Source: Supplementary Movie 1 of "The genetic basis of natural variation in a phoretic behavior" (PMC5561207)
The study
The authors compare wild strains of the nematode Caenorhabditis elegans to find the genetic basis of differences in nictation, a behaviour already known in dauer larvae (a stress-resistant, long-lived larval stage), in which the larva lifts and waves its body. They are interested in phoresy, the use of a more mobile animal for dispersal.

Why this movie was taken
It is a natural-history illustration for the introduction, using a related species, Caenorhabditis latens, rather than the C. elegans strains tested. It shows the surface of a rotten apple, with a dauer larva and a small, fast-walking beetle. It is a single colour view with no stated genotype, treatment or fluorescent marker; colours are not reporters. Much of the field is out of focus and the view shifts. Many frames are duplicates (about 421 distinct of 1292). No scale, frame interval or clock is given. The movie is identified from its caption and file order; the two frames seen carry no labels.

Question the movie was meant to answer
How does the dauer larva behave, and what is its relation, if any, to the beetle?

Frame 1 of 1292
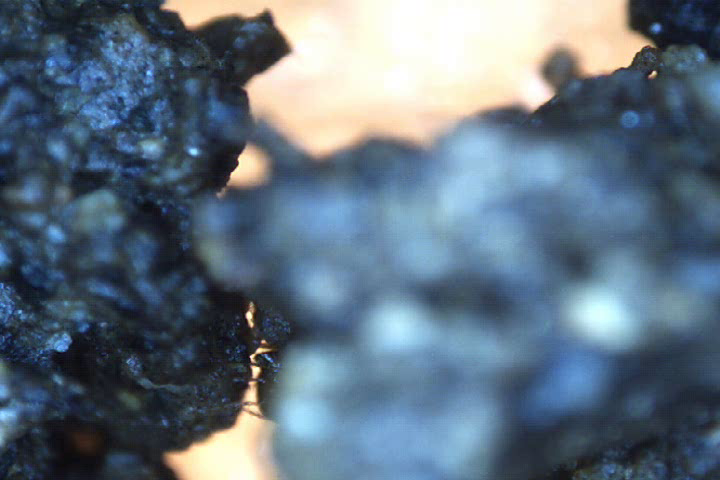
The system is a dispersal partnership that may form on decaying fruit: a Caenorhabditis latens dauer larva, a small beetle, and the rotten apple they share. Rot feeds the microbes that nematodes eat, but the patch is short-lived. In C. elegans, crowding pheromone, scarce food and heat lower insulin and TGF-β signalling and hence steroid hormone output, so larvae become dauers: non-feeding, sealed in a resistant cuticle and living on stored fat. Such a larva can climb a projection, stand on its tail and wave its body. In C. elegans this nictation is regulated by IL2 sensory neurons in the head [PMC8607169], and it improves the chance of attaching to a passing animal. The movie asks whether a C. latens dauer behaves this way and how it relates to the beetle.

The decayed material forms rough, moist-looking clumps with jutting edges and open gaps, the kind of relief a dauer could use to rise clear of the surface film that would otherwise hold it down. Thin dark strands bridge one narrow crevice, next to a dark mass that carries a small hard glint. A single view cannot tell arthropod limbs from slender worms, hyphae or plant fibres. No beetle or larva is identifiable yet, and no nictation or contact is shown.

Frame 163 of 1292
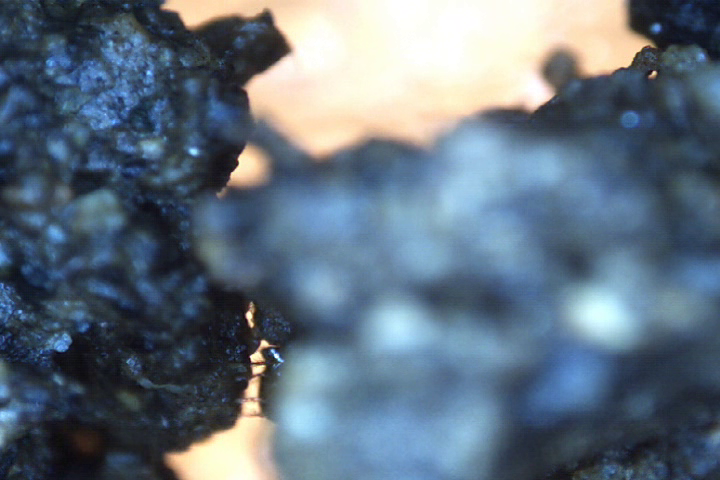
A small animal is moving in the crevice, and the best reading is an arthropod, perhaps the beetle, standing on one side with thin limbs reaching across. The dark mass that forms one edge of the gap shifts: its lower part first draws back a little, then pushes into the opening about two-thirds through, while the opposite wall stays fixed. The glint on that mass changes shape as it shifts, as a hard, glossy cuticle would.

The upper strands are dark and reddish and run from the mass to the fixed wall, which suits legs gripping the rot; their tilt changes as the body moves, so leg muscles are probably bracing and adjusting the trunk. The lowest strands are thinner and paler and also change shape and height repeatedly. They could be hind legs, antennae, or one or more slender worms bending in the air.

No head, joint or continuous worm body can be traced, so neither the arthropod's identity nor nictation is established.

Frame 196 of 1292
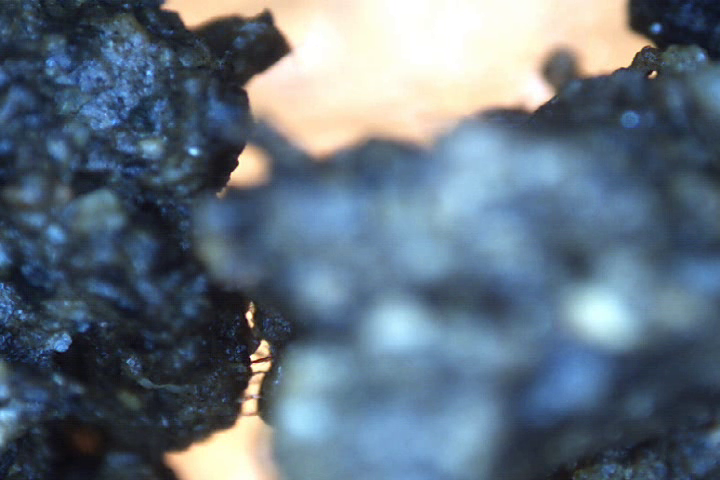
The arthropod shifts once and then holds nearly still, probably with its legs braced across the gap. The change comes early: the glint beside the gap goes out and is replaced by a weaker, longer one lower down, while the upper part of the opening widens, as expected if the dark trunk tilts or turns away from the lamps. The reddish strand that already spanned the gap stays attached on both sides but becomes oblique and clearer, and the strand beneath it tilts the same way. Two limbs swinging together with the trunk fit a body rolling on planted feet better than separate fibres.

After that step the strands barely move, so steady leg tension is probably holding the body in place. The thinner, paler strands lower down also keep their positions, and nothing in this interval separates legs, worms and fibres among them.

No joint, head or wing case is resolved, and neither nictation nor contact is shown.

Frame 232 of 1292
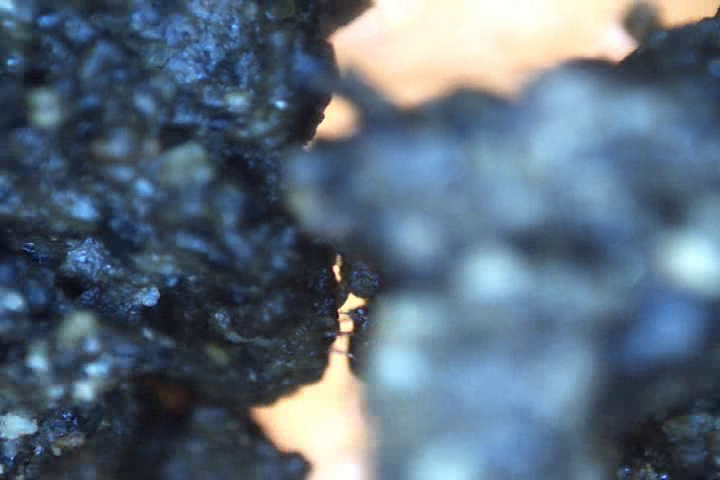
The arthropod steps again after its brief pause. The whole scene slides because the view was moved, so only changes relative to the crevice walls count. The thick reddish strand that had crossed the gap is gone when the view first sharpens, leaving that part of the opening clear, and a bright glint sits on the dark body beside it. Soon afterwards a dark, irregular shape with weaker glints reaches into the gap and a thin strand again crosses near its upper end. A leg lifted from the wall and set down again, with the trunk turning as it does so, would give this sequence, though no joint is resolved.

The two lower strands still span the gap and move only slightly. They could be planted legs or something passive; their stillness over so short a time does not decide it.

No raised, waving dauer is visible, and no contact is shown.

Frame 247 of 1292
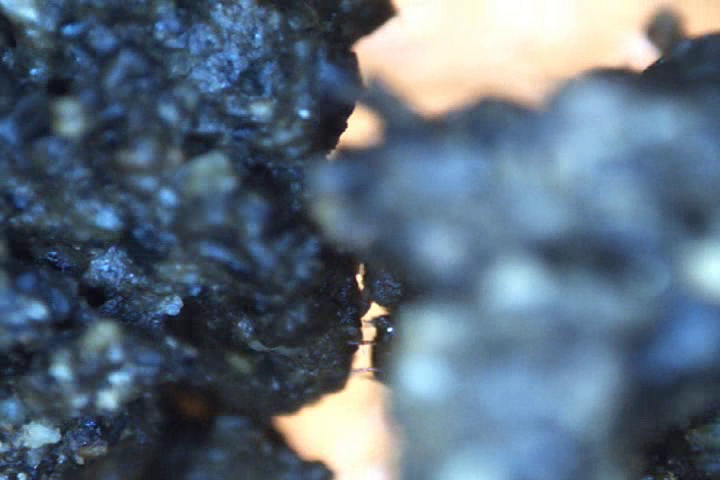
The animal in the crevice shifts one limb, or something attached near it, while the rest of its hold stays put. The image is unchanged for most of the interval, probably because frames repeat, and an apparent doubling of the strands is two blended views. Measured against the crevice walls, the lowest strand ends flatter and farther down the gap, while the two strands above it scarcely move. A sharp new glint appears on the dark body beside them, as expected if hard cuticle turned toward the lamps.

One strand moving while its neighbours stay fixed fits a single leg being repositioned while the others keep their grip. It would also fit a slender worm swinging from the surface, since this lowest strand is paler than the reddish ones above. A passive hypha is less likely, because nothing beside it was tugged.

No head, joint or whole swaying body is resolved, so neither nictation nor contact is shown.

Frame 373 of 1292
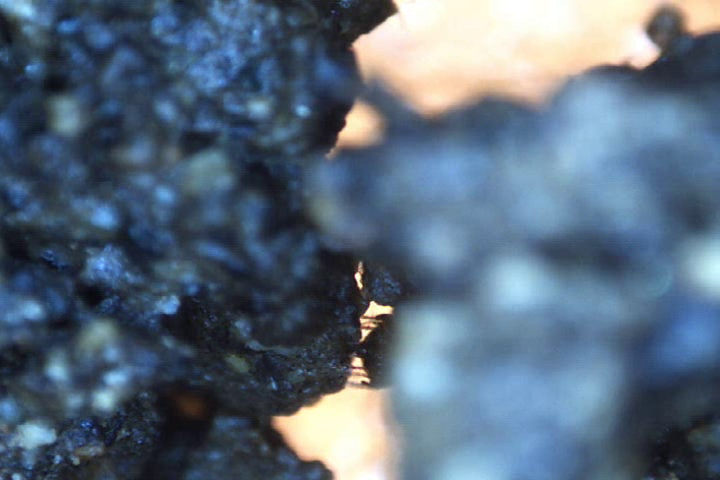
A small arthropod, probably the beetle, shifts its body within the crevice, and something slender beside it swings repeatedly. In the first half, one pale, thin strand near the lower end of the body swings between a steep tilt and a nearly flat position at least three times, while the reddish strand above it and the strand below it hold still. Rhythmic swinging next to fixed limbs could be a dauer waving from the body or the wall, or a leg or antenna being moved; no fixed tail or free head is resolved.

The dark body then bulges farther into the gap with a smooth, convex edge and brief glints, and ends as a rounded mass with several thin, dark strands reaching across above and below it. A bulky, opaque body with slender projections fits a sclerotised trunk and jointed legs. The animal is probably walking its legs across to the opposite wall, pulling the trunk after them.

No head, wing case or joint is resolved, so another small arthropod is possible. Nictation and contact remain unproven.

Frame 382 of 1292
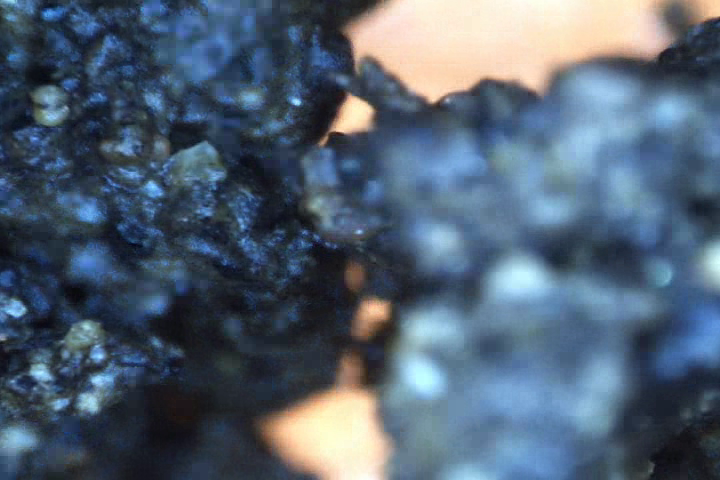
No behaviour can be read from the crevice animal over this interval: the focus moves to nearer rot, and the probable beetle's body and strands blur into the gap's outline. The dark bulk still narrows the opening in the same place, so nothing shows that it left, but its softening strands say nothing about whether the legs are still or moving.

The nearer habitat is now clearer. The decayed material forms irregular lumps, a pale two-lobed granule and a ragged projection at the edge of the upper opening. Known nictation needs such relief, because a larva must lift against the capillary pull of a water film, and a projecting tip would probably put it within reach of passing legs. The projection stays in place as it sharpens, so it is probably debris rather than a raised dauer. No larva is identifiable on these surfaces, and nictation and contact remain unshown.

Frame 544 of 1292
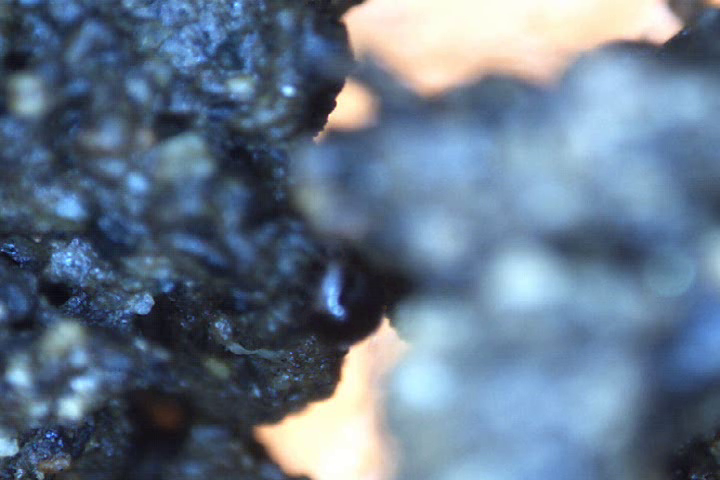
The crevice animal is now readable as a small beetle, and it crosses the gap onto the rotten wall and then climbs. Its dark body first moves over from the nearer lump, with a glint, and sharpens as focus reaches it. Thin, dark legs reach from its upper end to the wall. It then holds nearly still for a while before moving up the wall until it blocks the narrow opening above. The smooth, glossy dome fits hardened wing cases, which would protect the trunk in tight spaces; tarsal claws probably grip the rough wall while leg muscles lift the body.

During the climb a fine, pale strand shows against the backlight, hanging free from the beetle's trailing rim. It travels up with the beetle and changes its tilt, so it belongs to the beetle or to something riding on it. A dauer held by its tail would look like this, but a hind leg or long bristle is not yet excluded.

Another pale, slender strand lies on the wall beside the path and keeps its place and shape as the beetle passes, so it is probably a fibre.

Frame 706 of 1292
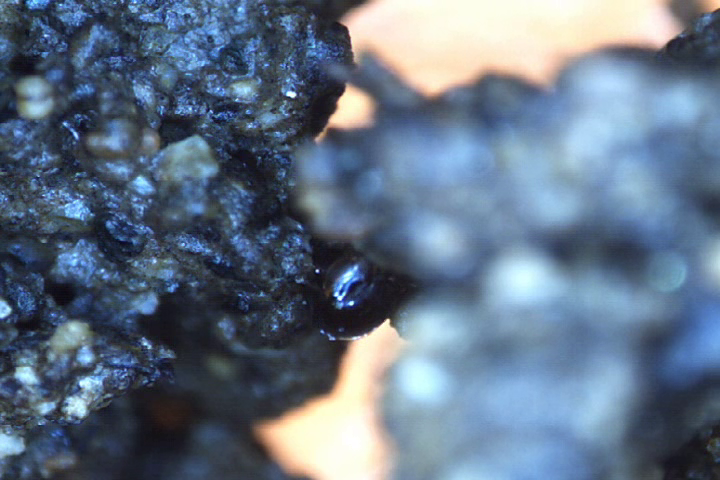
A dauer larva is probably riding on the beetle and waving from its back. The slender, pale strand at the beetle's trailing rim is fixed at one end to the dome, while its free part swings: it hangs down into the gap, lies back against the dome, reaches out again as a curved hook and then settles along the rim. It bends smoothly along its length, with no joints, and its attached end stays with the beetle as the trunk moves. Dorsal and ventral body-wall muscles contracting in turn would bend it this way, with the tail held to the cuticle, probably by a thin water film.

The beetle is not at rest beneath it. Its trunk rises by about a fifth of its width and later sinks most of the way back, while sharper focus splits the glint on its hard cuticle into points.

On the same wall, well away from the beetle, a second slender strand beside rounded granules tilts, shortens and lengthens while its surroundings stay fixed. It is probably another dauer nictating from the rot. Neither head nor tail is resolved in either animal.

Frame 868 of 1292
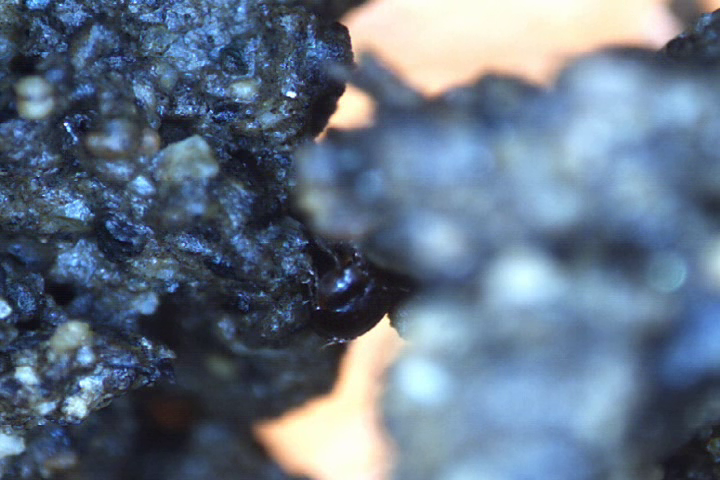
The beetle rocks within the narrow gap while the probable dauer on its back keeps waving. The trunk lifts partway, stays raised briefly, then drops back to about where it began, while the adjacent wall stays equally sharp. Through this the larva stays fixed to the trailing part of the dome: it first lies along the rim, then lifts into a shallow S with its free end clear of the cuticle, and ends projecting from the rim toward the wall. The smooth curves fit a muscular worm; the beetle's jointed legs, now visible as thin projections beside and above the body, look quite different. Leg flexion and extension probably cause the rocking, as the beetle probes for a foothold, so the larva can hold on while its carrier moves.

The slender strand beside the granules also keeps changing, alternating between straight and bent shapes and nearly vanishing at times, while the granules stay fixed and sharp. That strongly favours a second, nictating dauer over a passive fibre. It does not reach the beetle, so only the rider shows contact.

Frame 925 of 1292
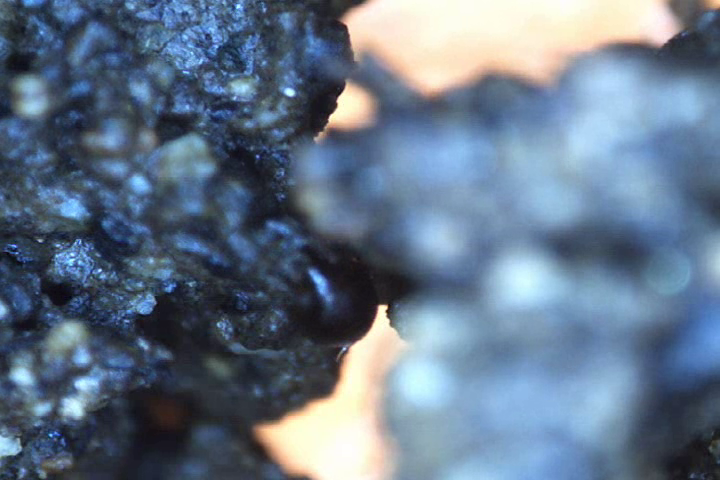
The beetle turns in place within the gap, bringing its domed side round, and then holds still, with its rider still attached. At first, thin, jagged projections beside the grooved body change position over a short time, consistent with legs stepping or regripping. The groove and most projections then pass out of view, replaced by a smooth dome with a row of glints. The beetle has probably rolled its leg-bearing side toward the wall, with hard wing cases facing outward.

The slender larva stays anchored on the dome's lower rim throughout. Its free part at first lies out along the rim and later hangs more steeply into the gap. Since the carrier is also turning, part of this change is the beetle's, but the free end also curves, so the larva is probably still moving itself.

The strand beside the granules stays straight and tilted for most of the interval, then drops from view as focus leaves that wall, so its disappearance here says nothing about its behaviour.

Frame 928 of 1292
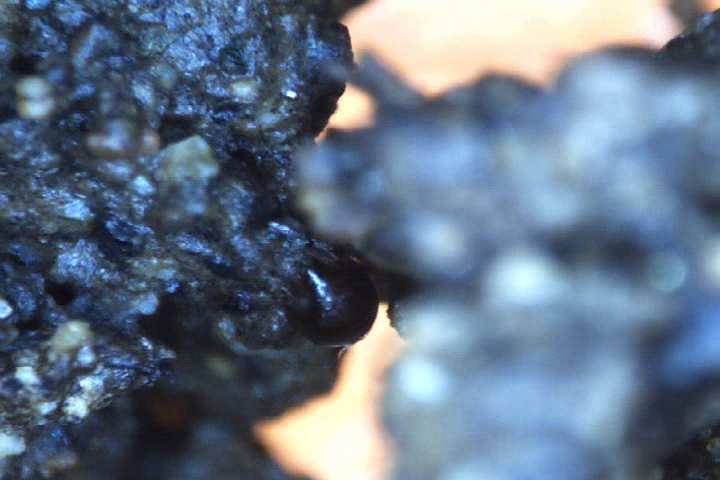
The beetle is holding still in the gap with its smooth dome facing outward, and the larva still hangs from its lower rim. The outline keeps the same place against both walls while focus shifts onto it, so the glint breaking into finer bright points reflects sharper imaging of hard cuticle rather than another turn. The beetle is probably gripping the wall with hidden claws, though no leg can be resolved to confirm it.

The rider's short, curved free end keeps its position and bend against the backlit gap. So few frames pass that this does not show it has stopped waving, only that its hold on the cuticle is steady.

The pale strand lying on the wall below and beside the beetle also keeps its place and shape, and unlike the rider it has no link to the beetle, so it remains probably a fibre.

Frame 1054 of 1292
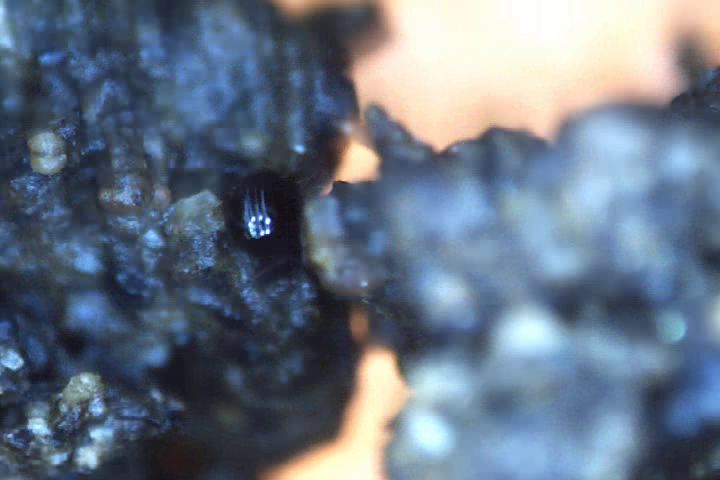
The beetle walks up the rot wall and carries the larva with it, so transport over the rot is now visible. It starts slowly with a slight turn, then climbs steadily by roughly one body width to lie beside a pale angular granule, uncovering the wall and gap behind it. Streaks along its leading side are probably legs; beetles commonly walk on alternating sets of three, but the steps are not resolved.

The larva stays joined to the rear of the dome as the gap falls behind. It first hangs from the rim, then stands out over the wall as a straight, bright rod, then swings inward and finally points back along the body before it can no longer be told from the glints. A fibre snagged on the wall would have been left behind, and a reflection would not reach past the beetle's outline.

The ring of points is probably the lamps mirrored in convex cuticle, and the final trailing lines are smear from the moving view. On the wall, the strand beside the granules is gone once that area is sharp again, so that larva has probably lowered itself or moved away.

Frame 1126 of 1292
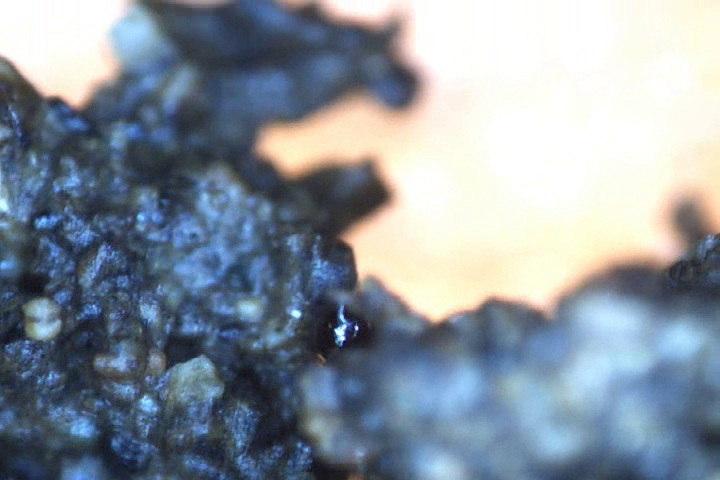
The beetle keeps climbing past the angular granule and then sideways into the narrow upper opening, with the dauer nictating on its back in the clearest view so far. The scene slides as the view moves, but against the granule the beetle goes steadily higher and away from it, until its dome blocks the opening and is partly hidden by the nearer rot.

The larva stands out from beside the lamp reflections as a slender body that extends past the beetle's outline and in front of the granule. It bends at its free end and changes angle while the reflections keep their pattern. It then shortens as the beetle turns, and later extends again on the other side, toward the rim of the opening. A reflection cannot stretch beyond the cuticle or bend on its own, so this is a body raised from the beetle, held probably by its tail.

Waving while already aboard could keep the larva searching for another carrier or a place to step off; that is a guess. No raised strand now stands beside the rounded granules, although they are sharp again.

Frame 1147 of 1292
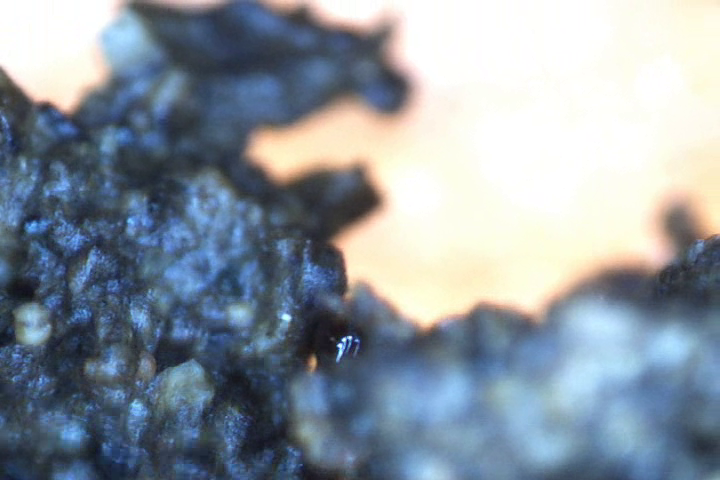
The beetle makes a small turn and shift inside the upper opening, then nearly stops, and the larva on its back swings out of view. Against the angular granule and the bright fleck on the wall, the dome moves away from the wall and slightly lower, toward the nearer rot. Most of this happens early, and a slit of backlight beside its underside widens as the body gives up that space. Its legs probably pushed against one wall while regripping the other, but they remain hidden.

The larva first stands nearly straight above the lamp reflections, then leans and curves toward the wall, and shortens to a small remnant while the reflections stay in place. Either it bent down onto the cuticle or it swung toward the viewer; the beetle's turn adds to the change. Its body was the movable part, since the glints beside it kept their grouping.

The later change of the glints into parallel streaks comes as the granules soften, so motion of the view or focus could explain it. The rider cannot be picked out among those streaks, and nothing shows that it has left.

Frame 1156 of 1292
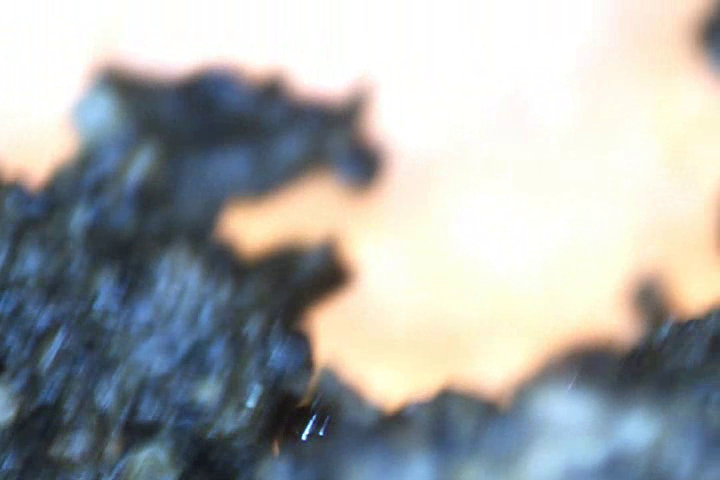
The beetle shows no clear movement and still sits wedged in the upper opening. The whole scene slides as the view is moved, but the glints on its cuticle keep almost the same distance from the wall's edge, and the backlit slit beside the body neither closes nor clearly widens. The glints stretch into parallel streaks, and bright flecks on the rot stretch the same way, so this smear comes from the moving view. The regripping described in the last note has therefore probably given way to a pause, with the hidden legs holding steady tension against the walls, although small leg or antennal movements would be lost in the blur.

The smear is long enough to hide a slender body on the dome, so the interval cannot show whether the rider is raised, lying flat or gone. It also hides the granules where the other larva had stood. A faint, thin streak appears on the opposite rim, but it runs with the smear and cannot be read alone. The blunt, upright projection there moves with its rim and does not visibly bend, which suits debris.

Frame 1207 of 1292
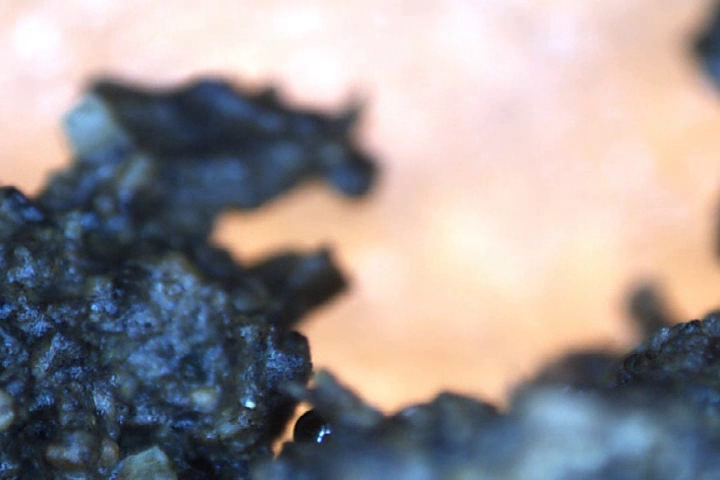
The beetle ends its pause with a short sideways shift, drawing its body off the rot wall and toward the nearer lump that hides its underside. It first stays wedged, its glints keeping their distance from the bright fleck on the wall, which supports the pause I inferred last time. Late on, the glints move away from that fleck and regroup, and backlight opens along the side of the dome, leaving a smooth, rounded edge clear of the wall. The fleck and wall hold still, so the body really moved, probably with a slight turn. Hidden legs on the near lump probably took the load while those on the wall let go or extended.

The rider is not clearly seen. A faint line stands above the glints at the start and then only weak marks remain, so the larva may be lying flat or on the side now hidden by the lump.

The granules are sharp again without a raised strand, so the larva there is still down or gone. On the opposite rim a tiny, pale, slender structure shows faintly early and again late; it could be another larva or a hypha.

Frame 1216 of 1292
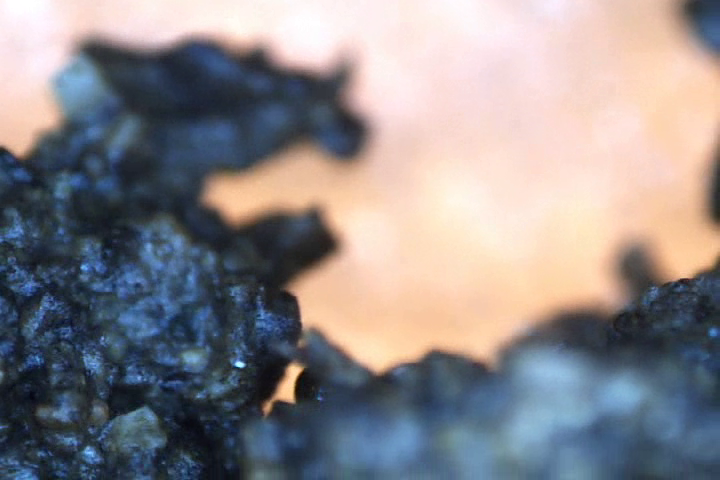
The beetle continues the withdrawal that began in the last interval, drawing its body farther from the rot wall and deeper behind the nearer lump. As the view slides, the bright fleck on the wall and the lump's edge keep nearly the same spacing, while the dome's rim draws away from the fleck. The backlit slit widens, and less of the body remains exposed. The clustered glints shrink to a faint remnant at the end, as expected if the glossy cuticle turns or slips out of the lamps' reach. Its legs are probably stepping over the hidden face of the lump, pulling the trunk into tighter cover, but none is resolved. Shelter-seeking is a guess about motive.

A curved, double line trails briefly from the glints as the view moves. It could be the rider raised once more, but smear could draw it too, and it is gone when the view sharpens. The larva's position is therefore uncertain.

On the opposite rim a tiny, slender structure leans clear of the rot. The granules late on carry no raised strand.

